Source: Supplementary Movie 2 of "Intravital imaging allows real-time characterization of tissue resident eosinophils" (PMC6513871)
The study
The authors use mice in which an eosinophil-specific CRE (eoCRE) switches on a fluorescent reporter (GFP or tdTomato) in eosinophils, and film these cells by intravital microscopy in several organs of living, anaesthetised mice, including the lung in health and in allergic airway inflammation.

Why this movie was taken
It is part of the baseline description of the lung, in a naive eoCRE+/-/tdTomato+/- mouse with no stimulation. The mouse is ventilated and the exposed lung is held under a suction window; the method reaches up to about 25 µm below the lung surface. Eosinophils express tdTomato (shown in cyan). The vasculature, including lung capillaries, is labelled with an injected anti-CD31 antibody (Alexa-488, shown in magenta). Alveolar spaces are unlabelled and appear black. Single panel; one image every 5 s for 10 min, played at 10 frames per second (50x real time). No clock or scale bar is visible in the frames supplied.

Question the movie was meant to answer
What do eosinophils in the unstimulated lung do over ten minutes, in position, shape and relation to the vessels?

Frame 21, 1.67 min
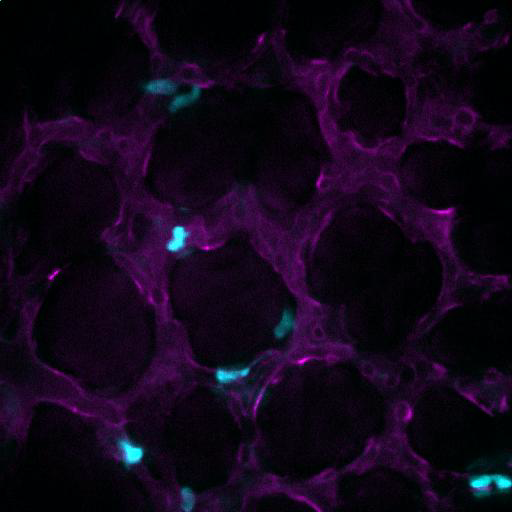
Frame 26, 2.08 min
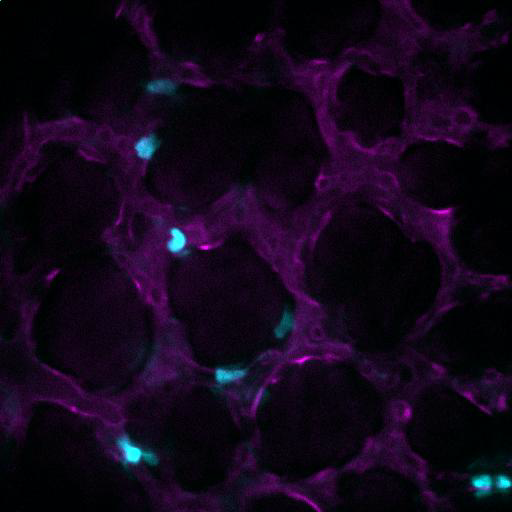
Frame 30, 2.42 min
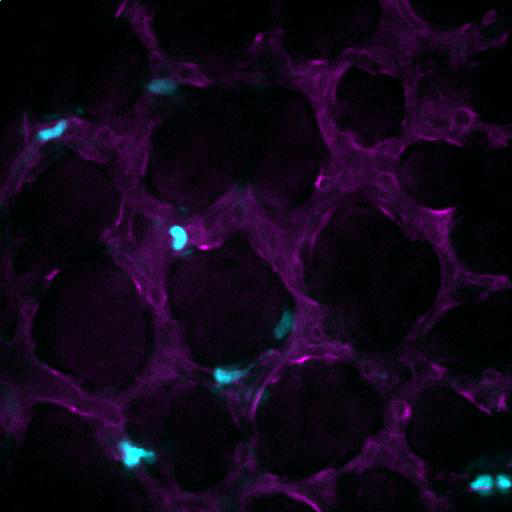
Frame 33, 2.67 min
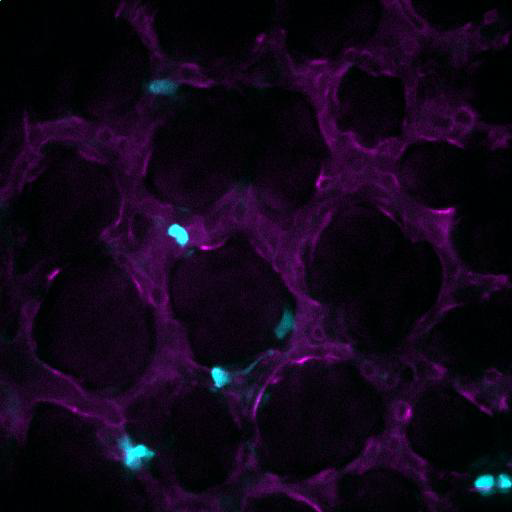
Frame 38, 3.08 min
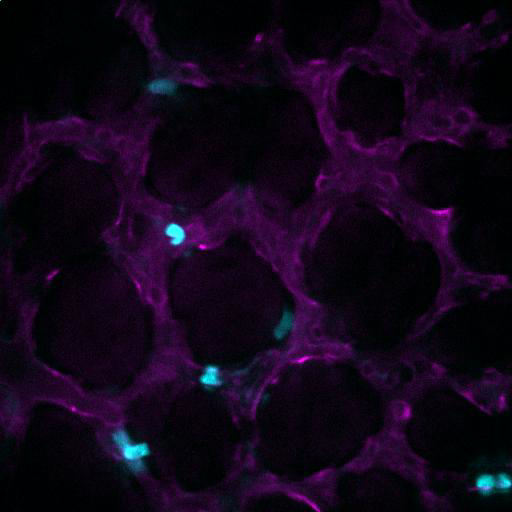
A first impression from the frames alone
Minutes-long thread whose far end stays near the cell's original rear, then is drawn in. Seen: as the body shifts along the wall (about 1.7-3 min), a thin tdTomato-positive thread is left behind. Its farthest visible tip, both at about 2.5 min and again at 8.0-8.2 min, lies close to where the cell's own far end was at 0.00 min. So the rear seems fixed to one spot while the body moved on. Between these times the distal part dims and returns. After about 9 min the tip retreats and the near part thickens. Inference: this looks like a long-lived anchored uropod or retraction tether, or a process caught in a side capillary, rather than ordinary crawling, in which the rear retracts within seconds to a minute or so. The background does not predict such a long tail on a resting eosinophil. A rear-anchored cell would be kept on station against flow.

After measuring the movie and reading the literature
One lung eosinophil's tail stays put for minutes
In an unstimulated mouse lung, one eosinophil inside the blood vessels moved its body along the vessel but left its tail tip near one spot for about eight minutes, joined by a thin thread, before drawing the tip in.

No test of adhesion, flow or force can be run on this movie, so the claim kept is about position and shape, in one cell.

One of eight tracked eosinophils, and one of the four present throughout, carries a long thread. A second crawling cell moved a similar distance without a lasting one, so this is not a general habit of resting lung eosinophils on this evidence.

In the tailed cell, the later tip position coincides with the cell's own rear end at the start (76 px along the thread path). From frame 7 to 58 the body moves 43 px, about 18 um on an estimated scale, while the tip moves 2 px. The tip then creeps to 74 px by frame 103, and is drawn in to 44 px in the last 90 seconds. It therefore stays in a 9 px band for eight minutes. Drift is at most 0.6 px. The distal signal disappears once the tip has gone, so it is not a fixed fibre.

Several measurements temper this. Part of the thread is near background in frames 47-78, and stricter thresholds lose the tip for part of that time. Brightness follows that of an out-of-focus neighbour, so focus may contribute, but the distal spot follows it inversely. Retraction and regrowth is unlikely, not excluded. The tip also slips while the body is stalled, which a taut tether does not predict.

The source paper pictures the cell. Fig. 4a shows the thread from one to nine minutes and the text mentions 'long, mobile processes'. In Supplementary Fig. 3, intravenous anti-CD45 labels body and thread, so the thread is leukocyte membrane reachable from blood. A bright CD45 spot sits at the tip, but the body has bright spots too, and CD45 signal without matching tdTomato continues beyond the tip.

The simplest account is a retained rear: it stays behind, stretches as the body leaves, then comes in. Wedging in a capillary branch or attachment to an unlabelled leukocyte would look the same. The leading edge advances about 10 px after withdrawal has begun. That would fit release of a restraint, or simply resumed crawling; it is one event.

The nearest opened paper describes neutrophil tethers in inflamed venules. What remains new is modest: one example in a resting lung eosinophil, with a measured near-stationary tip, an eight-minute duration and a final withdrawal that the passages and figures I read do not describe.

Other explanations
1. Tail wedged in a narrow capillary branch, not adhesively anchored: about 14%. For: the thread follows the septum beside a CD31 arc. Against: nothing decisive. Needs plasma dye and z-stacks.

2. Tip held by another leukocyte or debris: about 8%, and compatible with the main reading. For: grey CD45 signal without matching tdTomato runs beyond the tip. Against, for the nearby dim eosinophil only: its centroid moves only a few px (277.5-281.7, 330.1-333.8) with no sign of being pulled as the thread is withdrawn. A tdTomato-negative cell is not visible in the movie and cannot be tested.

3. Active process that retracts and regrows to the same place (cytoneme-like): about 7%. For: distal dimming, stricter thresholds losing the tip in mid-movie, apparent outward brightening at frames 78-82. Against: signal at 69-76 px stays above the null through the dim phase (10-13 versus 1.5-5), the thread first appears by the body leaving, and focus may contribute.

4. Static autofluorescence, bleed-through or drift: below 1%. Signal vanishes after the tip leaves; drift at most 0.6 px; CD45 labels the thread.

5. A separate cell's process crossing the plane: below 1%. The thread is continuous with the body early and late and is drawn toward it.

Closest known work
Nearest: PMC13694715 (opened, passages). Neutrophils inside TNF-inflamed cremaster venules carry tethers to endothelium; 35% of wild-type cells had tethers elongated by at least one cell body (about 10 um); GPR84 loss gives lagging tails. Same: retained leukocyte rear at a vessel wall. Differs: neutrophils, inflamed venules. Left as new: one example in a resting lung eosinophil, with tip position and duration measured.

PMC6513871 (opened, passages and figures): source; same cell and thread shown, tip behaviour not described.
PMC10431918 (opened, passages): uropod of extravasating neutrophils stays trapped at the vessel wall; CD31 promotes detachment. Differs: outside the vessel, inflammation.
PMC8230032 (opened, passages): neutrophil tethers to about 16-20 um, short-lived; cytonemes that form over minutes without flow.
PMC4192594 (opened, passages): neutrophils deform and crawl in skin capillaries during infection; no long tether in the passages read.
PMC3808352 (abstract only): uropod retraction defect without filamin-A.
Searches covered open PubMed Central titles and abstracts only and found no paper on an anchored tail in a resting intravascular eosinophil.

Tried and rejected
Drift and duplicate frames: none that matter. Static fibre or bleed-through: rejected, signal ends when the tip leaves. Pull on the dim neighbouring eosinophil: none seen. Dimming explained by local CD31 sharpness: no correlation, but brightness covaries with the neighbour, so focus stays open. Contiguous-threshold tip tracking was unstable; replaced by ridge contrast with 3-frame averaging. Search for threads on other tracked cells: 0 of 7 others. Left-edge values for frames 1-7 in a check came from another cell and were not used; a check excludes that cell.

